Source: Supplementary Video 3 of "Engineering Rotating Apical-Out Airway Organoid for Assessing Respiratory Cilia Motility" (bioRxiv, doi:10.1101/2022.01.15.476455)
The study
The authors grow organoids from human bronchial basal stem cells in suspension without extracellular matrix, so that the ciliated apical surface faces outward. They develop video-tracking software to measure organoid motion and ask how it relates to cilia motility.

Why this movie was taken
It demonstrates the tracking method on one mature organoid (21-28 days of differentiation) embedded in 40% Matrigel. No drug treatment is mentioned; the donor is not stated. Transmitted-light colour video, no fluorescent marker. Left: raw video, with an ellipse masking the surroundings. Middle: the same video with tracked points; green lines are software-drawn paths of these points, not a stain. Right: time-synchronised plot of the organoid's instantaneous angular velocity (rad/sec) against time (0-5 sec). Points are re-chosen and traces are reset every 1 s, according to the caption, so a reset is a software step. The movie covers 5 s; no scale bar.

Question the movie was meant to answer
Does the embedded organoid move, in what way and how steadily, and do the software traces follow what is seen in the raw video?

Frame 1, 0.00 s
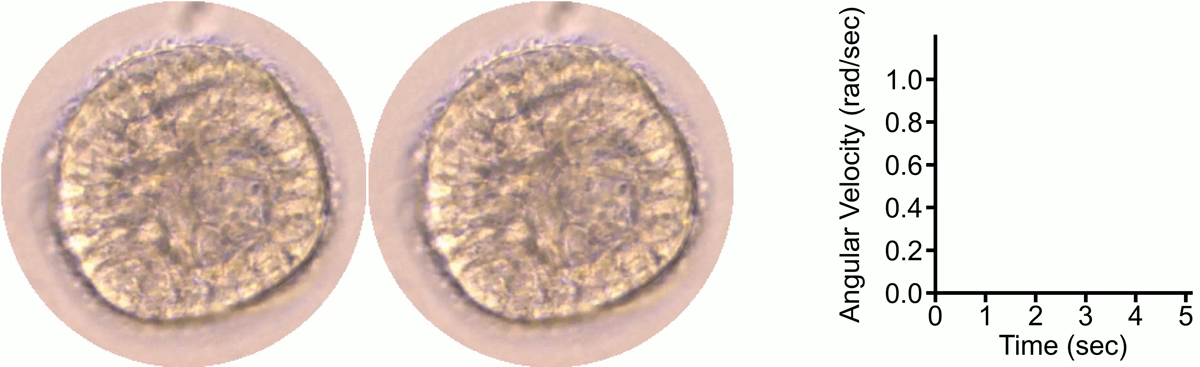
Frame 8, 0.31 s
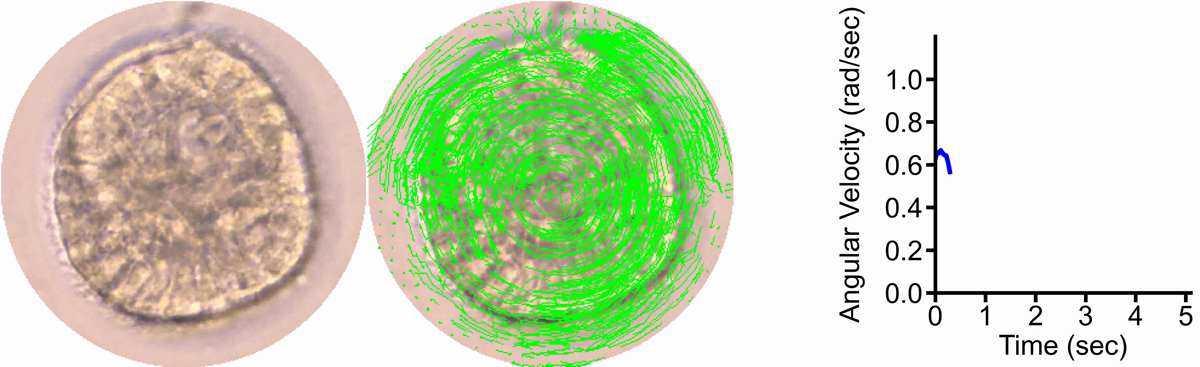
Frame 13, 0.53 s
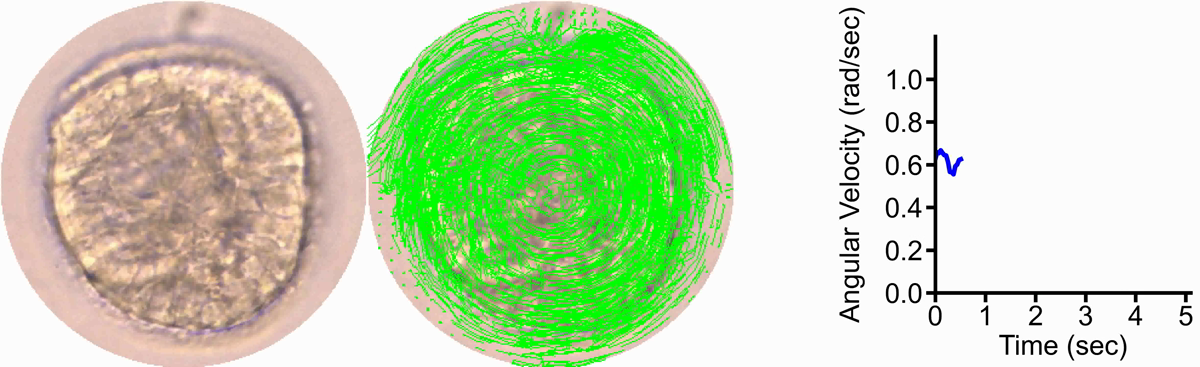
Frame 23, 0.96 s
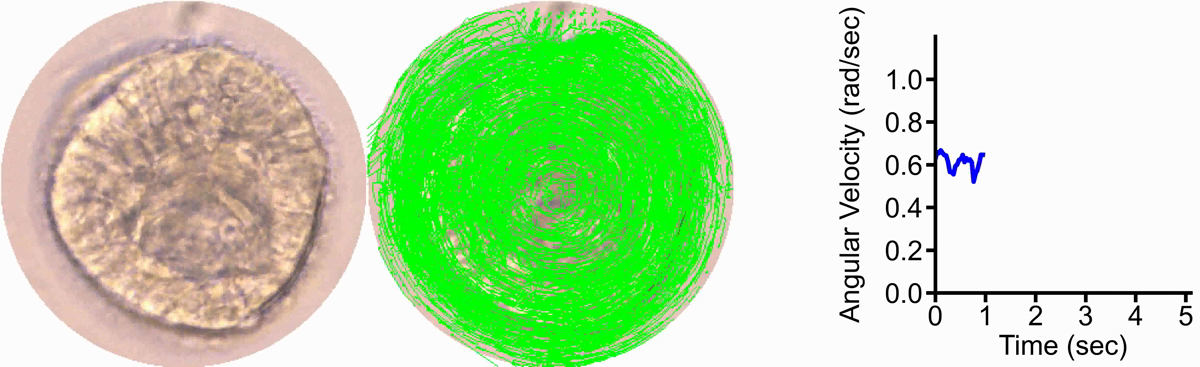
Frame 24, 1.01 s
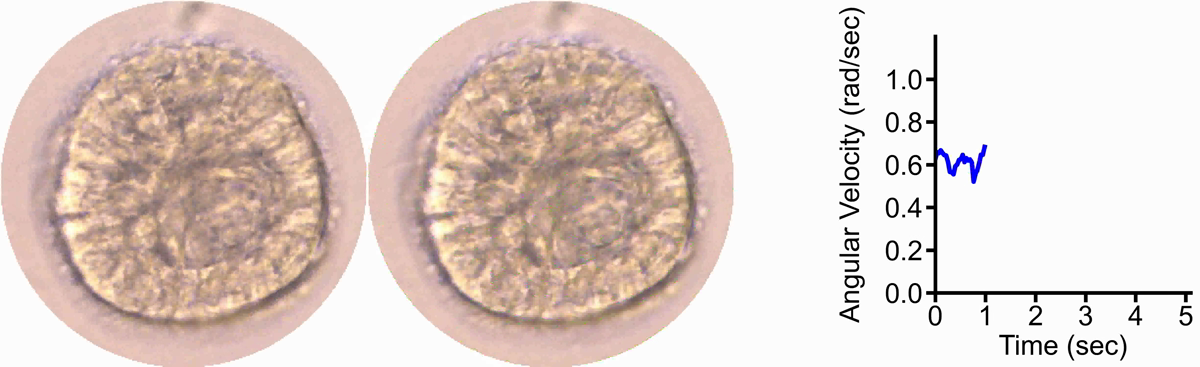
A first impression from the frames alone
A non-round organoid spins nearly five turns in gel without rebound or visible gel drag. Seen: a body with a distinct corner and flatter sides turns in place in one direction, the corner keeps its shape, and the speck in the gel stays put. Established: an elastic gel bonded to the surface would wind up and recoil, and Matrigel is such a gel. Inference: the epithelium has a lubricated cavity at least as wide as the circle swept by its corner, so the gap should be thin at the corner and wider beside the flats. Cilia, secreted mucus, or proteolysis and wear of the gel could have made it. The film in that gap, not bulk gel stiffness, may then set the rotation rate, which matters when speed is used as a readout of cilia.

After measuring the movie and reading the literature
Spinning airway organoid tugs a mark outside it
A lopsided human airway organoid spins steadily in one direction inside its gel, but the mark just outside it is not still: it swings about 5 pixels and comes back on every turn, so the organoid slips past its surroundings and also moves them.

Said first: no test in these files shows what fills the gap, how it formed or whether it sets the speed. The once-per-turn motion rests on one speck in one movie and is not established in the three other movies with rotating embedded organoids.

Airway organoids with outward cilia can spin when embedded in Matrigel. The first reader saw a cornered organoid spin without dragging the gel, and inferred a lubricated cavity.

The spin is real: 4.61 turns, 0 reversals in 114 steps. Steps fall on multiples of about 6.8 degrees, so frames are unevenly sampled. The movie's clock implies 5.8 rad/s while the plot reads about 0.57, an unexplained tenfold mismatch.

The 'still' speck is not still. It swings about 5 px along and 6 px across the surface, with a free best period of 0.98 turn, alike on all 4 full turns. It returns within about 1 px over the movie. Stationary synthetic specks stamped on the same frames at 11 other angles move at most 0.28 px, so the organoid's moving halo does not make it. 'No rebound or visible drag' is therefore wrong here. An elastic gel wall pushed by the uneven outline is the likeliest reading; a strand waving in the pocket remains possible.

The slip half of the interpretation holds in 4 of 4 rotating embedded organoids. A fixed ring set off from the organoid, with loose cells rearranged between, is seen in 1 of them, Video 2. In the main movie a band beside the flat side may be partly out-of-focus tissue. Video 4's debris moves 0.84 px near the rotation period, but over two turns only; Video 2's near speck is weaker still, and neither passes a phase-randomised null, itself a weak test. Video 5's particle could not be tracked. Debris beside a PCD organoid shows no rhythm, and a drug-stopped organoid moves 0.14 px or less.

Secreted mucus as lubricant is weakened: the authors found no MUC5AC+ goblet cells in standard medium. The surface may simply never have bonded, since organoids were mature when embedded.

The paper reports and plots rotation (Figures 3-5, S4) but in the parts read does not describe a pocket or gel motion. Gel degradation leaving possible space around apical-out nasal organoids is known (PMC10762242). What is left as new is the cyclic displacement, a modest finding worth a bead test.

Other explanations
1. Gel bonded and winding up: under 2%; 4.61 turns, 0 reversals.
2. Gel not set, liquid around: about 5%; the speck returns with under 1 px net shift. Methods state gelation and filming next day.
3. The speck is a strand or debris attached to the pocket wall and waving in fluid: about 30%. Its stalk reaches the outer band; not excluded.
4. Apparent motion from the organoid's moving halo: about 3%; synthetic stationary specks move at most 0.28 px. That control used the other angles, not the speck's own.
5. Upper-left band is out-of-focus tilted organoid, not a pocket wall: about 35% for that band; does not explain Video 2.
6. Secreted mucus as lubricant: weakened, not excluded. The paper found no MUC5AC+ goblet cells in standard medium at day 21; other mucins are not covered there.
7. Pocket made by cilia wear or proteolysis, or simply never bonded: undecided. One non-rotating PCD organoid has a fuzzy rim with loose cells, weak evidence that rotation is not needed.

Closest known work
Source preprint 10.1101/2022.01.15.476455 (opened): same rotation; pocket and outside motion not described in what I read. Its iScience version was not found in the search and not read.
Nearest opened paper: PMC10762242 (passages), apical-out nasal organoids in a collagen-alginate gel; the gel degrades and may leave empty space. Same: space around an outward-ciliated organoid. Differs: another gel, organoids grown in it for weeks; no once-per-turn displacement in the passages read.
Seen only as search results, not opened: PMC5364668 (outward-ciliated nasal spheroids, PCD); PMC7612859 (Matrigel mostly linear over a wide strain range).
Left as new: cyclic displacement of outside material in step with a cilia-driven turn, in one movie.

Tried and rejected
Phase correlation on a wide speck window: 18 px outlier, failed its shift control; replaced. R-B outlines too ragged for gap widths. Polar tracking of Video 2 failed; self-similarity used instead (38-39 frames). Several Video 2 'control specks' were the tumbling cells (16-22 px), and the first periodic fits there included a trend that inflated R2; redone with detrending. The phase-randomised null in a check gave p 0.07-0.32 for Video 2 near speck and p 0.12 and 0.51 for Video 4, i.e. not significant; it keeps the spectrum and so has little power, and it also gave low p for tiny motions (0.11-0.17 px) of a stopped organoid and a far speck, so I rely on it neither way. Phase-dependent speed: R2 0.15, not claimed.

